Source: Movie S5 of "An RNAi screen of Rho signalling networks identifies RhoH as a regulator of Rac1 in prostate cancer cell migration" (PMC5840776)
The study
The authors use siRNA to deplete Rho-family signalling components in PC3 human prostate cancer cells and test how this affects migration, cell shape and signalling. One of the proteins studied is RhoH, an atypical Rho GTPase.

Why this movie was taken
It shows a PC3 cell treated with an siRNA against RhoH (siRhoH-1) and expressing a FRET biosensor for the GTPase Rac1 (PAK1 PBD-YPet and CyPet-Rac1; FRET rises when active Rac1 binds the PBD). Companion movies show a control siRNA and a second RhoH siRNA. Single panel, pseudocoloured biosensor signal; no colour key is printed, but warmer colours presumably mean higher Rac1 activity and blue lower. Cells were on Matrigel-coated coverslips, imaged by wide-field epifluorescence with a 40x objective. One frame every 10 s for 10 min (61 frames); no clock is printed. Scale bar 10 µm.

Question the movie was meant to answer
Where in the cell is Rac1 active when RhoH is depleted, and how does that activity relate to movements of the cell edge over time?

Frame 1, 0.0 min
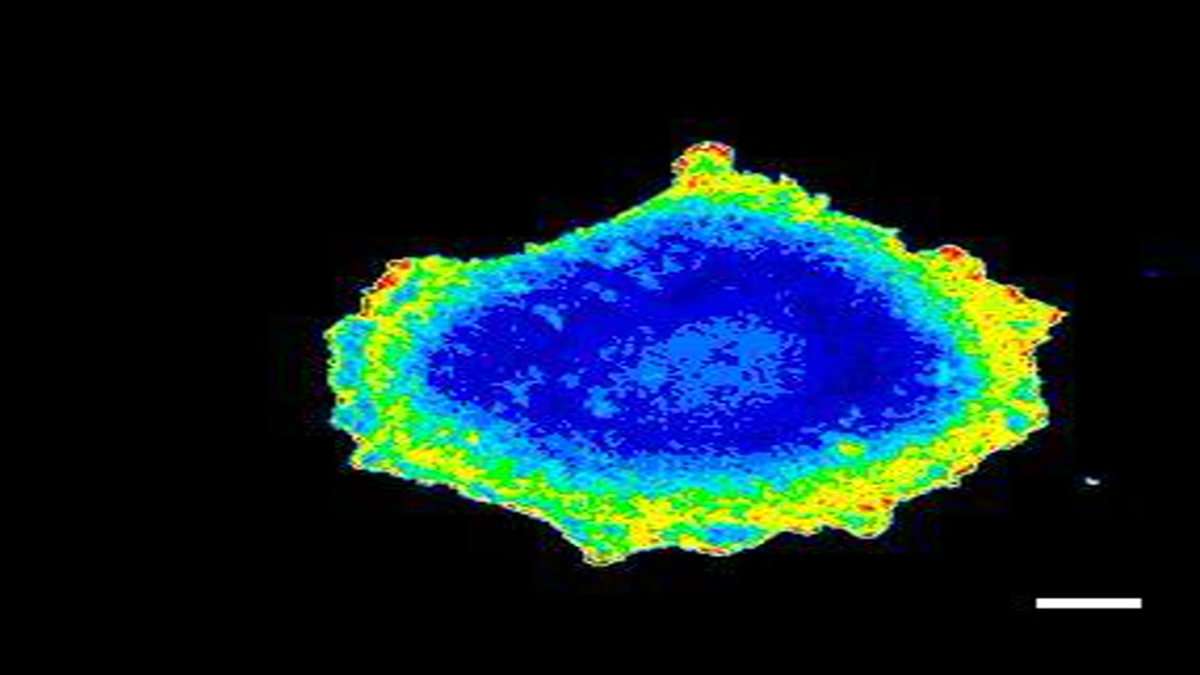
This PC3 cell holds active Rac1 in a band around almost its whole margin, while its thick central body reads low. Rac1 switches between a GDP-bound form, largely kept in the cytosol by RhoGDI, and a GTP-bound form, loaded by GEFs at the plasma membrane and switched off by GAPs. In other migrating cells, active Rac1 recruits the WAVE complex, Arp2/3 then builds branched actin, and the membrane is pushed out as a lamellipodium; adhesions to matrix, here Matrigel, give that actin something to push against. The biosensor reports active Rac1 through binding of the PAK1 PBD to CyPet-Rac1. RhoH is an atypical, GTPase-deficient Rho protein, so its effects probably depend on its amount and its partners, and depleting it tests whether it helps confine or time Rac1 activity.

The cell is broad and angular, with several blunt protrusions and no single dominant front. The strongest FRET sits in small patches at protrusion tips and corners, while neighbouring stretches of margin are weaker, suggesting that Rac1 is activated locally at several competing sites. Unequal distribution of the two sensor chains between thin edge and thick body could exaggerate this gradient. One frame cannot show which patches are advancing, or whether RhoH loss caused the pattern.

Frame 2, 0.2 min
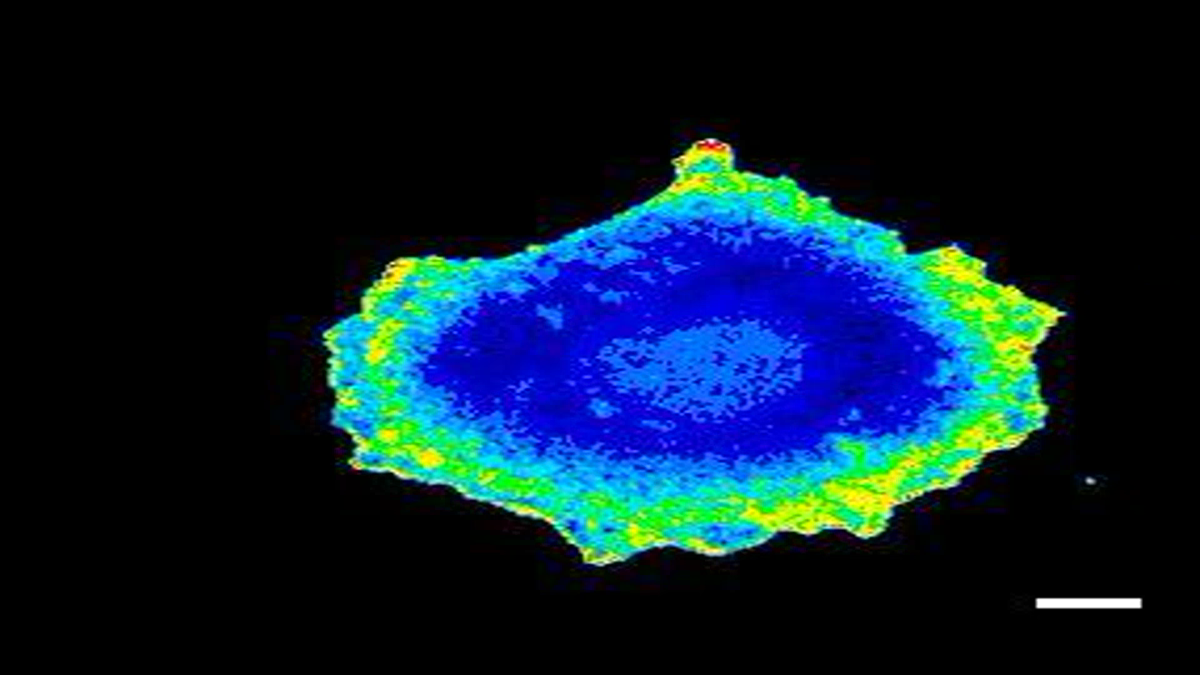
The cell keeps its shape over these 10 s, but reported Rac1 activity falls by about a quarter, on the display scale, around nearly the whole margin at once. The strongest patches at the corner protrusions fade, and the band of high FRET becomes weaker, while the outline barely moves. Individual Rac1 patches could plausibly switch off this fast, through GAP-driven GTP hydrolysis and release of the PBD. A simultaneous drop on all sides is harder to explain by local signalling, and the control cell and the second RhoH-depleted cell also lose margin signal between their first two frames, though less. A start-up effect of imaging, such as early acceptor bleaching, therefore probably contributes, and the drop should not be read as an effect of RhoH loss.

The difference between sites is more informative. The narrow protrusion at the top of the cell keeps an intense tip while the other corners dim, so activation there is probably being sustained, perhaps by GEFs held at that membrane. That tip has not clearly extended, so high Rac1 activity and edge advance are not yet linked; actin assembly may lag, or be balanced by retrograde flow.

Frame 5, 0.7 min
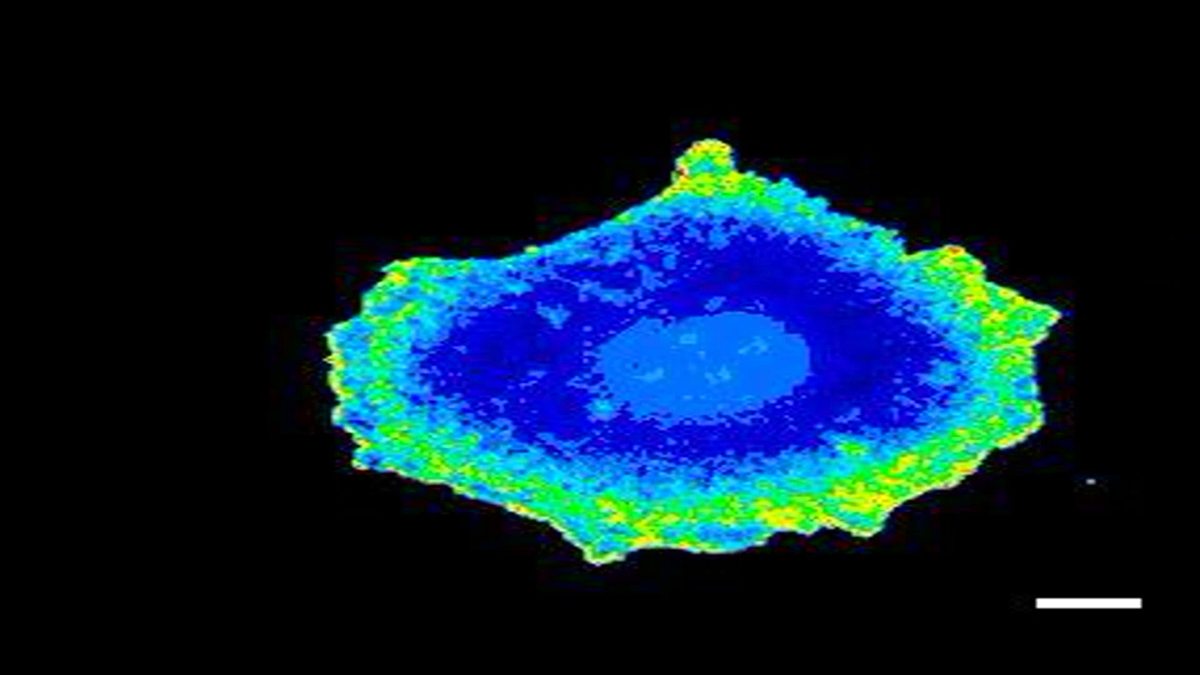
The top protrusion loses its intense Rac1 activity over these 30 s: high FRET at its tip fades step by step, leaving only moderate activity there and a small strong patch on one side of its neck. Activation at the tip therefore outlasted that at the other corners only briefly, probably because GAPs overtook GEF input. The tip neither extends nor clearly retracts, so this burst produced no visible advance; actin polymerisation may have been offset by retrograde flow or membrane tension. Elsewhere the marginal band persists with shifting small patches. The outline is nearly fixed, although the upper left, right and lower right corners, where FRET is falling, start to draw in by a few tenths of a micrometre.

The nucleus, meanwhile, reads slightly higher and becomes a uniform oval with a few brighter spots, possibly nucleoli. Rac1 can enter nuclei in other cells, but the rise is small, the stepped colour scale exaggerates it, and it is over within about 40 s. The centre of the control cell also rises over its first minute, so this is more likely a settling of the sensor reading at the start of recording than nuclear Rac1 activation.

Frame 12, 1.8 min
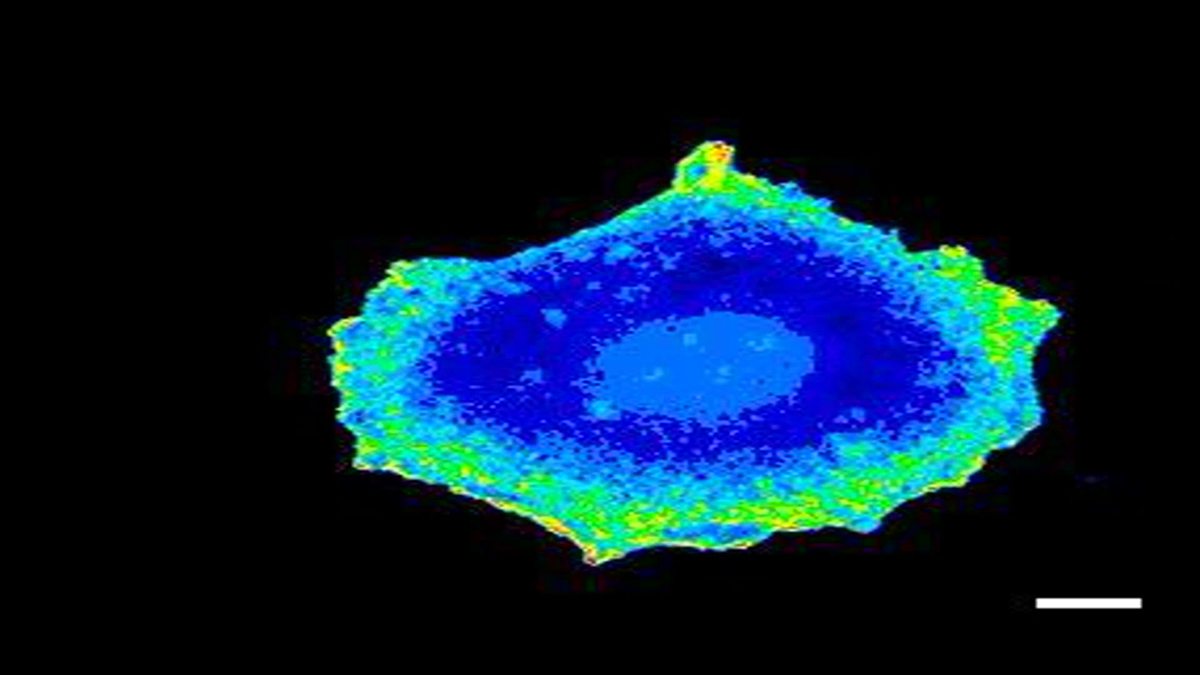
Rac1 strengthens again at the top protrusion after its earlier decline: high FRET returns at the tip from about 1.3 min and by 1.8 min runs down one flank, while the opposite flank reads lower. The site is therefore excitable again within about a minute, probably because GEFs or adhesions that recruit them persist there. The tip narrows and leans slightly toward the active flank without clearly lengthening, as local actin assembly could make it do.

Elsewhere, the two lower margins diverge. On the right, the broad band loses about a quarter of its signal, the lobe at the lower right corner shrinks and the edge beside it sinks inward by up to about a micrometre. On the left, a thin intense rim strengthens along the smooth margin leading to the bottom corner, and from about 1.3 min this stretch starts to creep outward. Losing ground where Rac1 falls and gaining it where Rac1 rises fits Rac1-driven branched actin at the edge, with membrane tension pulling in what is no longer supported. The shifts are small, and ratios in such a thin rim can be distorted by background subtraction [PMC8418531]. The nuclear reading holds steady, which makes a global drift a poor explanation for these opposing local changes.

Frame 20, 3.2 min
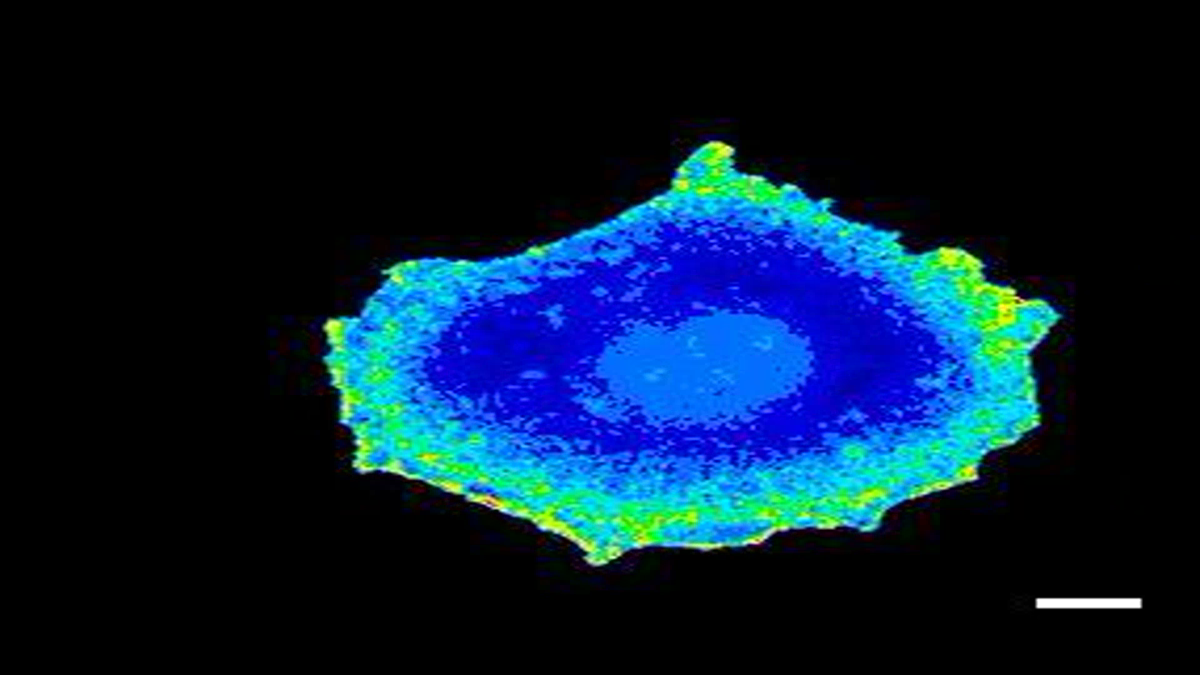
Rac1 activity in this cell keeps flickering from site to site while overall activity in the margin slowly declines. At the lower left corner, a patch of high FRET spreads inward from the edge by 2.3 min, then breaks up and largely fades by 3.2 min. The tip of the top protrusion has also dropped back to moderate activity, and the less active flank of that protrusion draws in. By contrast, Rac1 strengthens late between the two right-hand corners. Local GEF loading followed by GAP-driven shut-off would explain these pulses, with no site holding activity long enough to become a dominant front.

Two stretches on the left do move with their Rac1. The rim at the left corner strengthens until about 2.8 min, and the corner squares off and creeps out by about a third of a micrometre. The smooth margin between the lower left and bottom corners keeps its intense rim and continues to edge outward. The lower right margin, where FRET is now weaker, sinks further between corners that adhesions probably hold. Where the lower band weakens, bleaching may contribute, but the steady nucleus and the local rises argue against a purely global loss. Without the control, this pattern cannot be attributed to RhoH depletion.

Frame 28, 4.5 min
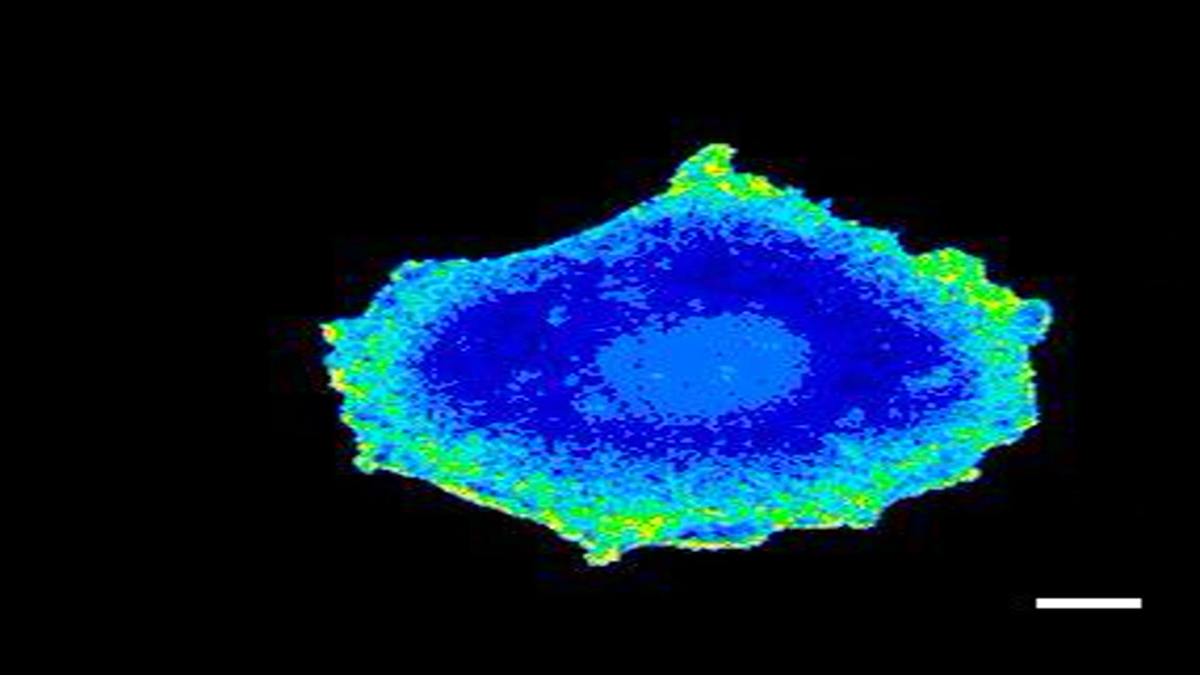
The right-hand corner now changes shape while its Rac1 activity falls. Its pointed tip draws back by about a micrometre between 3.5 and 4.0 min and by 4.3-4.5 min ends in a rounded knob, low in FRET inside and moderate at its rim. The active region just behind the tip weakens, while the neighbouring shoulder keeps a broad active patch without advancing. Local Rac1 shut-off would remove support for branched actin and could let the tip retract and round up under membrane tension. A small ruffle or bleb is equally possible, since a thicker fold could lower the ratio by itself.

A similar low pocket persists behind the thin rim beside the bottom corner, so Rac1 is not simply graded from edge to centre. At the left corner, Rac1 concentrates into a small spot by 4.3-4.5 min, and the corner extends by another few tenths of a micrometre with that spot at its point. Patchy activity near the bottom corner and top protrusion is maintained or renewed, so the decline in the margin has slowed. The margin average still drifts down, so slow bleaching remains possible beneath the local changes.

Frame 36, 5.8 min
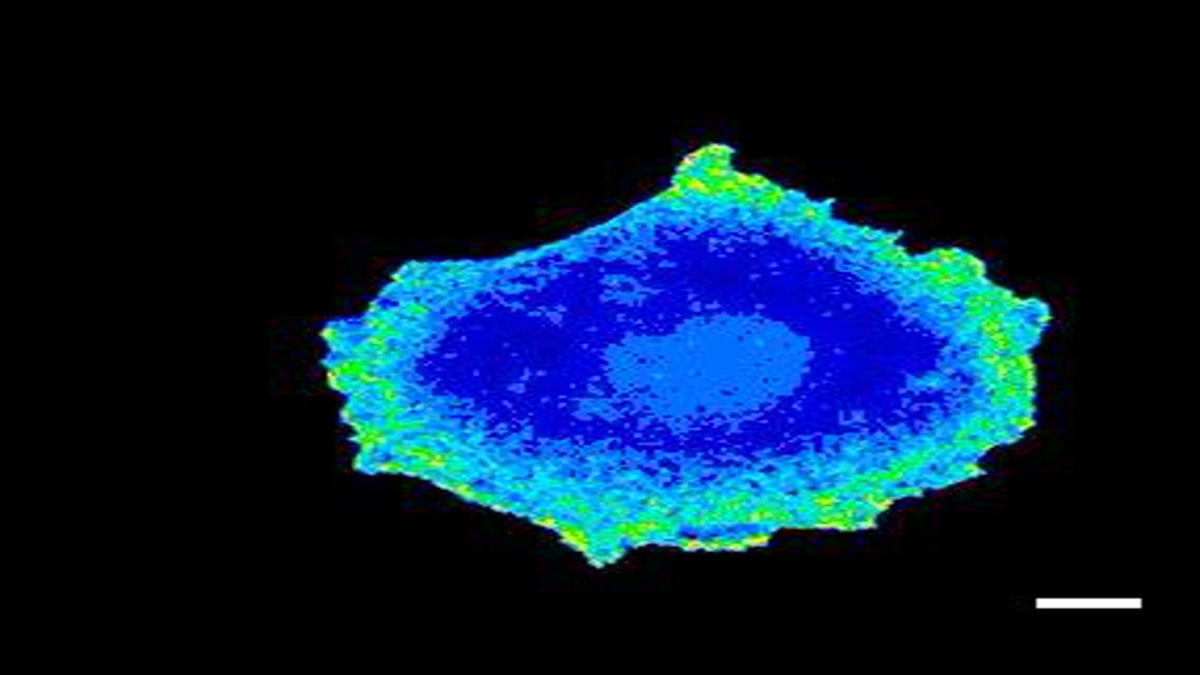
Rac1 activity on the right side of the cell shifts along the margin rather than rising or falling as a whole. The shoulder beside the right-hand corner stays active for about a minute, with a brief peak at its edge near 5.0 min, then weakens to a moderate level by 5.8 min. Meanwhile a band of slightly higher FRET builds behind the corner and down the neighbouring margin. Activation could be spreading laterally through Rac1-GEF feedback, or separate adhesion sites may be firing in turn; patchy flicker prevents a choice. The shoulder does not extend during its longer active period, so sustained Rac1 activity is not enough for advance at this site.

The rounded knob persists, its low interior fluctuating without trend. Blebs in other cells usually retract within a minute or two, so a small ruffle or folded tip now seems somewhat likelier. At the bottom corner the tip sharpens as its activity falls. The adjacent thin rim instead strengthens, and its edge creeps back outward by a few tenths of a micrometre, regaining ground it had lost by about 3 min. That is what renewed Rac1-driven actin assembly at a tensed edge would produce.

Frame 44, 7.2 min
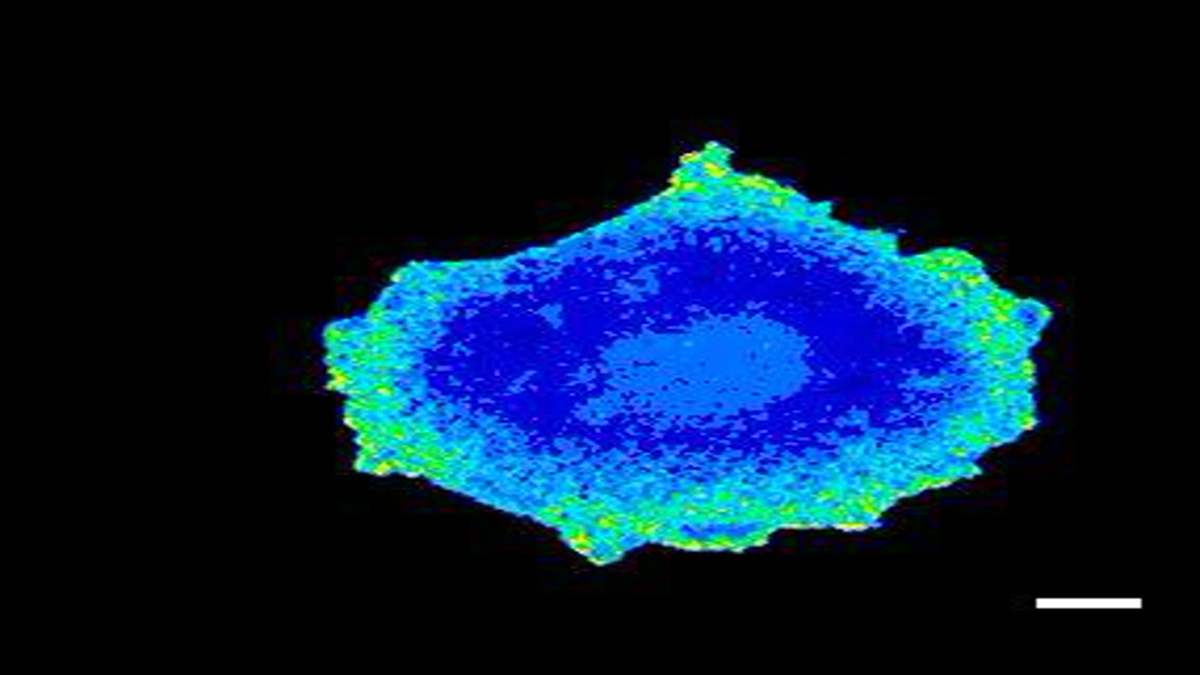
Rac1 activity on the left of the cell becomes confined to the blunt corner region. At 5.8-6.0 min, weakening patches of high FRET still run from the lower left corner along the smooth margin toward the bottom corner. That stretch then fades further, mostly from 6.5 min, while patches persist along the left margin and regroup at the lower left corner by 7.2 min. Corners probably keep adhesions that retain Rac1 GEFs, whereas smooth edges between them are typically under contractile tension, which in other cells goes with RhoA activity and low Rac1. The smooth margin had been creeping outward; it now stops and slips back by a few tenths of a micrometre as its rim dims, which fits loss of actin support there.

The top protrusion holds its Rac1 activity while the margin average falls, with brief patches at its tip and neck between about 6.2 and 7.0 min, and dips at 7.2 min. Its rounded end narrows to a point. As at 1.8 min, activity accompanies reshaping rather than lengthening. The right-hand knob still has a low interior and is becoming pointed again, and its persistence further disfavours a simple bleb.

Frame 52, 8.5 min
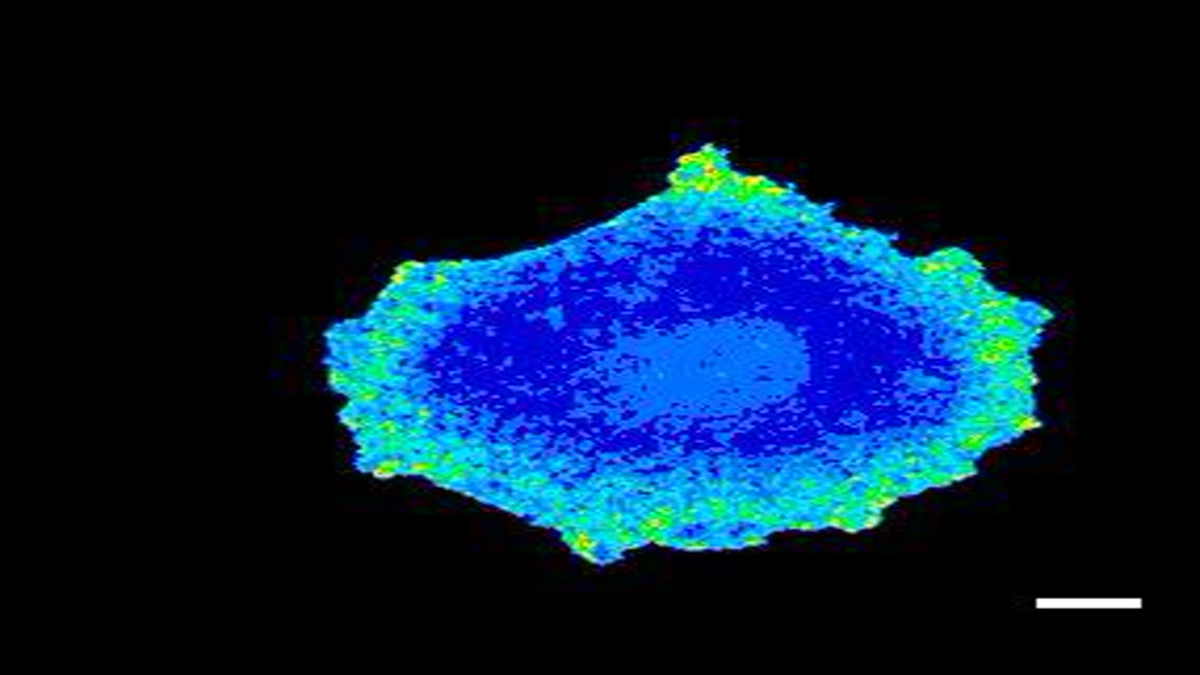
Rac1 activity on the left side of the cell redistributes between corners. The strong patch inside the lower left corner persists in flickering form until about 8.3 min, then shrinks to a thin rim along the corner's lower edge, while the left margin above it weakens. The left corner, whose edge has now lost most of its high FRET, gives back part of its earlier small advance. From 8.0 min the upper left corner gains small active patches, clearest at its edge by 8.5 min. These corners could compete for limited GEFs or active Rac1, but independent pulses would look similar. My earlier picture of activity confined to the lower left corner was therefore only transient.

The top protrusion instead keeps high Rac1 activity at its tip and neck for about a minute without lengthening, so actin assembly, if increased, is probably balanced by retrograde flow or tension. The thin rim beside the bottom corner loses FRET by 7.7 min, and over the following minute its edge starts to sink inward again. Its edge thus slips in after Rac1 falls, as it had crept out while Rac1 was rising, which suggests that Rac1-driven actin helps hold it against tension. The right-hand knob keeps its pointed tip and a low interior that only flickers in contrast.

